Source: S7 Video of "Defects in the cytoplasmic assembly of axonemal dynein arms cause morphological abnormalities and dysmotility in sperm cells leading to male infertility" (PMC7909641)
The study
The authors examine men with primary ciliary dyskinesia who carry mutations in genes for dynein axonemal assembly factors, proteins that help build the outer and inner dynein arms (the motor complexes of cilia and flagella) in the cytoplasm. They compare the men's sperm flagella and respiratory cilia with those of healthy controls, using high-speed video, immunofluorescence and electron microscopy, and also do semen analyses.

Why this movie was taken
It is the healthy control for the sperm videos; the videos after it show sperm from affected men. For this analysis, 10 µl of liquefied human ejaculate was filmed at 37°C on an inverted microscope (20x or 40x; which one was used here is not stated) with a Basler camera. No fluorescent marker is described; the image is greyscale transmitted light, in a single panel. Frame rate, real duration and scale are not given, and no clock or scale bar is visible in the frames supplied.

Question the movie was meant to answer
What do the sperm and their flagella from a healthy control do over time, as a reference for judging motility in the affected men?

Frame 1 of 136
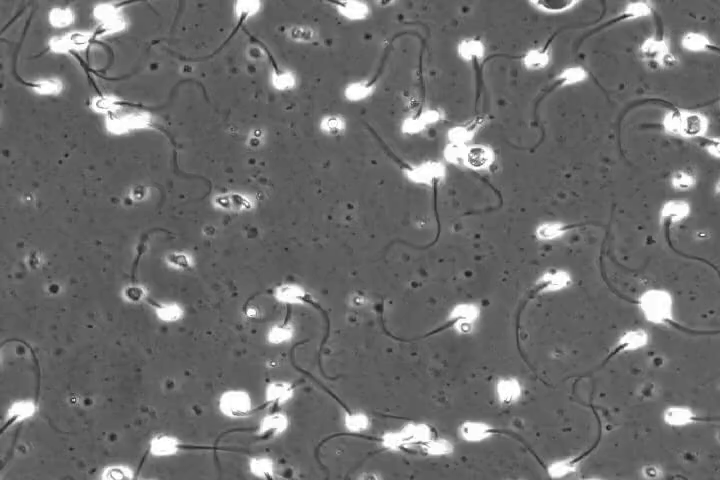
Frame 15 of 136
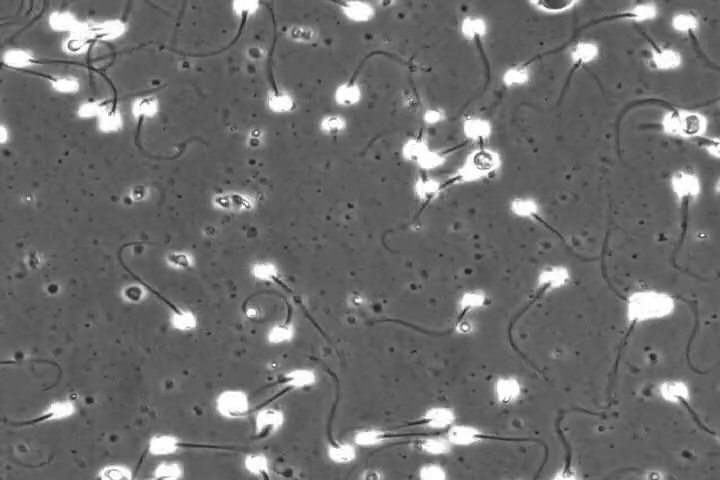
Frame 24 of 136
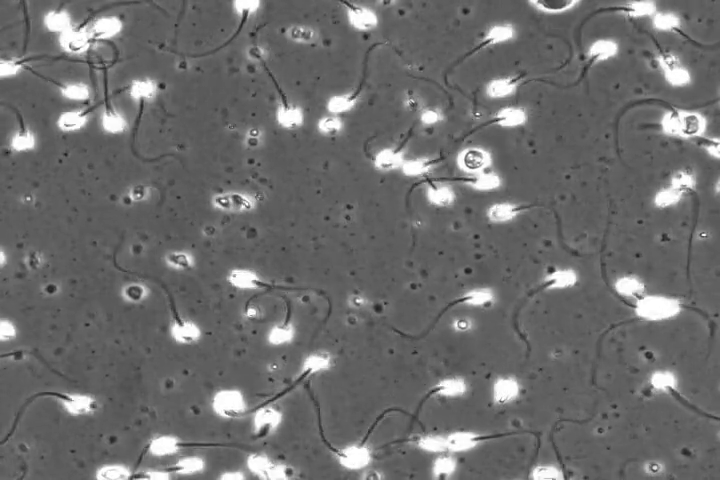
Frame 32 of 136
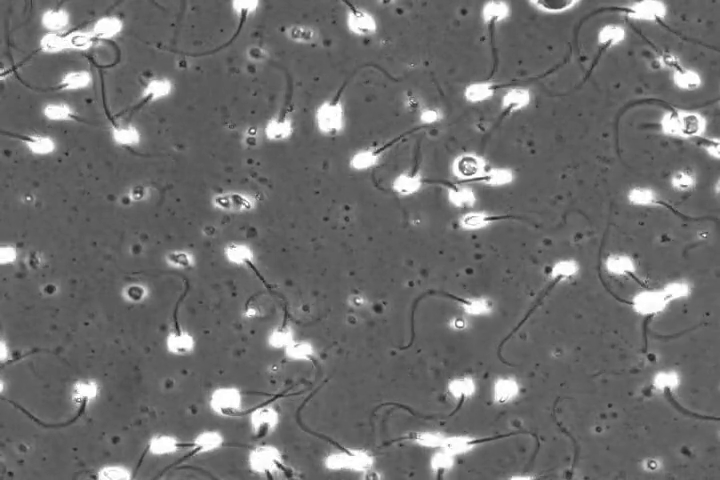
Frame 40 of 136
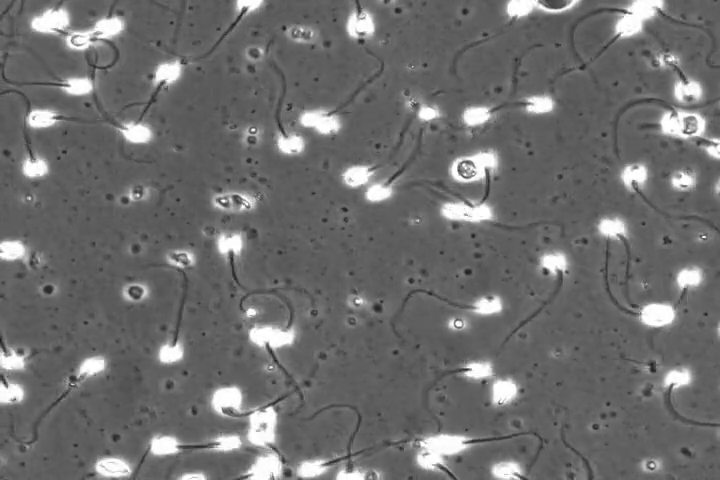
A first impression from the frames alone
One sperm stops repeatedly in a similar smooth C, with the C mirror-reversed in one of the three stops. Seen: the tail holds a smooth arc during three stops (about frames 1-13, 66-103 and 122-136). Followed from head to tip, it curves in the same sense in the first and third stops and in the opposite sense in the second. Between stops it beats, with bends in both directions. Inference: the axoneme may park in one preferred curved state, seen from the opposite face after a half roll. Alternatively it can lock in either of two opposite bends, meaning either dynein set can be left dominant. Either case implies a switch-like arrest, not a random freeze or lack of motors. The earlier notes recorded the stops but not the recurring shape or its reversal. The shape could reveal which control step stops the beat.

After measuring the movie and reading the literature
Stalling sperm rests in a mirror-flipping C
One healthy human sperm nearly stops beating three times with its tail in the same gentle quarter-circle arc, mirror-reversed in one of the three stops, but a stuck neighbour holds the same arc and why it flips is untested.

A sperm that keeps stopping offers a look at its tail when the beat fades. In this healthy-control film one cell does so three times, and the first reader's description holds for that one cell. It can be followed throughout, including a head-to-head contact at frames 60-66 where each cell keeps its own tail side.

Two things the interpretation needs could not be tested: which face of the head is seen, because heads are saturated, and whether passing flow moves the resting tail, because the control traces were too noisy.

What is seen: all three stops show an even arc turning about 90 degrees over the first 72 pixels (-87, +93, -97). Stop 2 matches stop 1 once mirrored (RMS 2.7, against 44 unmirrored) and stops 1 and 3 match directly (3.2). Scatter is typically 3-5 but reaches 12 at the base in stop 2 and 24 distally in stop 3. Beating frames differ from the arc by a median of 20.5 with either sign allowed.

Two results weaken the idea of a special parked state. A stuck neighbour, the only other sperm traced, has the same curvature magnitude within RMS 2-5, and immotile patient sperm also show static curved tails. The arc may be just a rest shape. Also, stop 2 is not wholly still: a small wobble recurs about every 10 frames and runs tipward with a 4-frame lag, against 12 and 5 in the full beat. This suggests a faded beat in 1 of 3 stops, but its size is near tracing scatter and the stuck tail wobbles in partial step with it (r 0.5). Stops 1 and 3 are as still as the stuck cell.

Why is it mirrored? At the first reversal the beat bias reverses as well, the tail is straight and the head narrowest, which fits the whole cell turning over, as Babcock and colleagues describe in mouse sperm (PMC4354980). Against this, the head dims where mouse heads brighten, and at the second reversal it grows. So 1 of 2 reversals supports turning over. I put it at about 50%, a switch between opposite bends without turning at about 25%. Contacts bracket stop 2 and may trigger it, but not the free-tailed stop 1.

The paper uses this film only as a motile control, and the passages read do not mention this; Fig 9 gives lengths only. Patient films cannot test it. It is one cell, without a time scale; cause and mechanism are untested. What is left as new is a mirrored resting arc in one human sperm, built from familiar ingredients.

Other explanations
1. Switch between two opposite bends without turning over (either dynein set dominant): about 25%. For: reversal goes through a straight tail and a bend starting at the base; second reversal lacks a narrowing head. Against: the bias outlasts single beats in frames 1-29 and 39-105. Untested and not excluded.
2. Generic rest arc, not a special parked state; compatible with turning over or switching, about 65% as a description of the shape. For: 1 of 1 stuck cell traced (oval head) has curvature magnitudes within RMS 2.0-4.9 of all three stops (image). Patient sperm that lack dynein arms also show static curved tails in S10 and S11 (seen, not traced). Against: the stuck cell may itself be an arrested live sperm.
3. Mechanical hold or trigger by contacts: about 20%. For: stop 2 starts at a head contact (frames 60-66) and ends after others touch (97-102); in stop 3 a head lies over the tail. Against: in stop 1 the tail is free.
4. Wobble in stop 2 is flow from neighbours: about 40%. For: the stuck tail wobbles too (SD 1.1-1.2 px v 1.5-3.6 px) and correlates at r 0.5, ours leading by 2 frames. Amplitude is near tracing scatter. Against: ours travels base to tip at beat-like speed.
5. Identity swap or display artefact: under 5%.

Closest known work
Nearest opened: PMC4354980 (passages): mouse sperm with an asymmetrical beat roll episodically, so the apparent side of the asymmetry alternates, with a linear waveform at the transition. Same: side reversal through a straight tail. Differs: mouse, beating cells, head face visible and head bright on edge. Left as new: the mirrored arc seen across near-stops in one human sperm.
PMC10063217 (opened at one passage): model with a no-beat equilibrium and a Hopf bifurcation to beating; theory, no mirrored stops.
PMC6249098 (opened at passages): switch-point review, dyneins on opposite sides alternate with bend direction; bears on rival 1.
Not opened, abstract openings only: PMC5680276, PMC10729817, PMC11809349, PMC8387022, PMC8812456 (average curvature, head rotation, rolling with asymmetrical beats, repeated behaviour switching).

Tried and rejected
Lag analysis of the stuck control tail failed on noisy traces and missing values, so self-generated beating in stop 2 is not proven; it was not tested in stops 1 and 3. Head face could not be read; blob size and aspect ratio support turning over at 1 of 2 reversals and not at the other, and head brightness goes the wrong way. Sine fits explained only 37-50% of variance, so autocorrelation was used. No other free-swimming sperm in S7 was traced, so frequency of the behaviour is unknown.

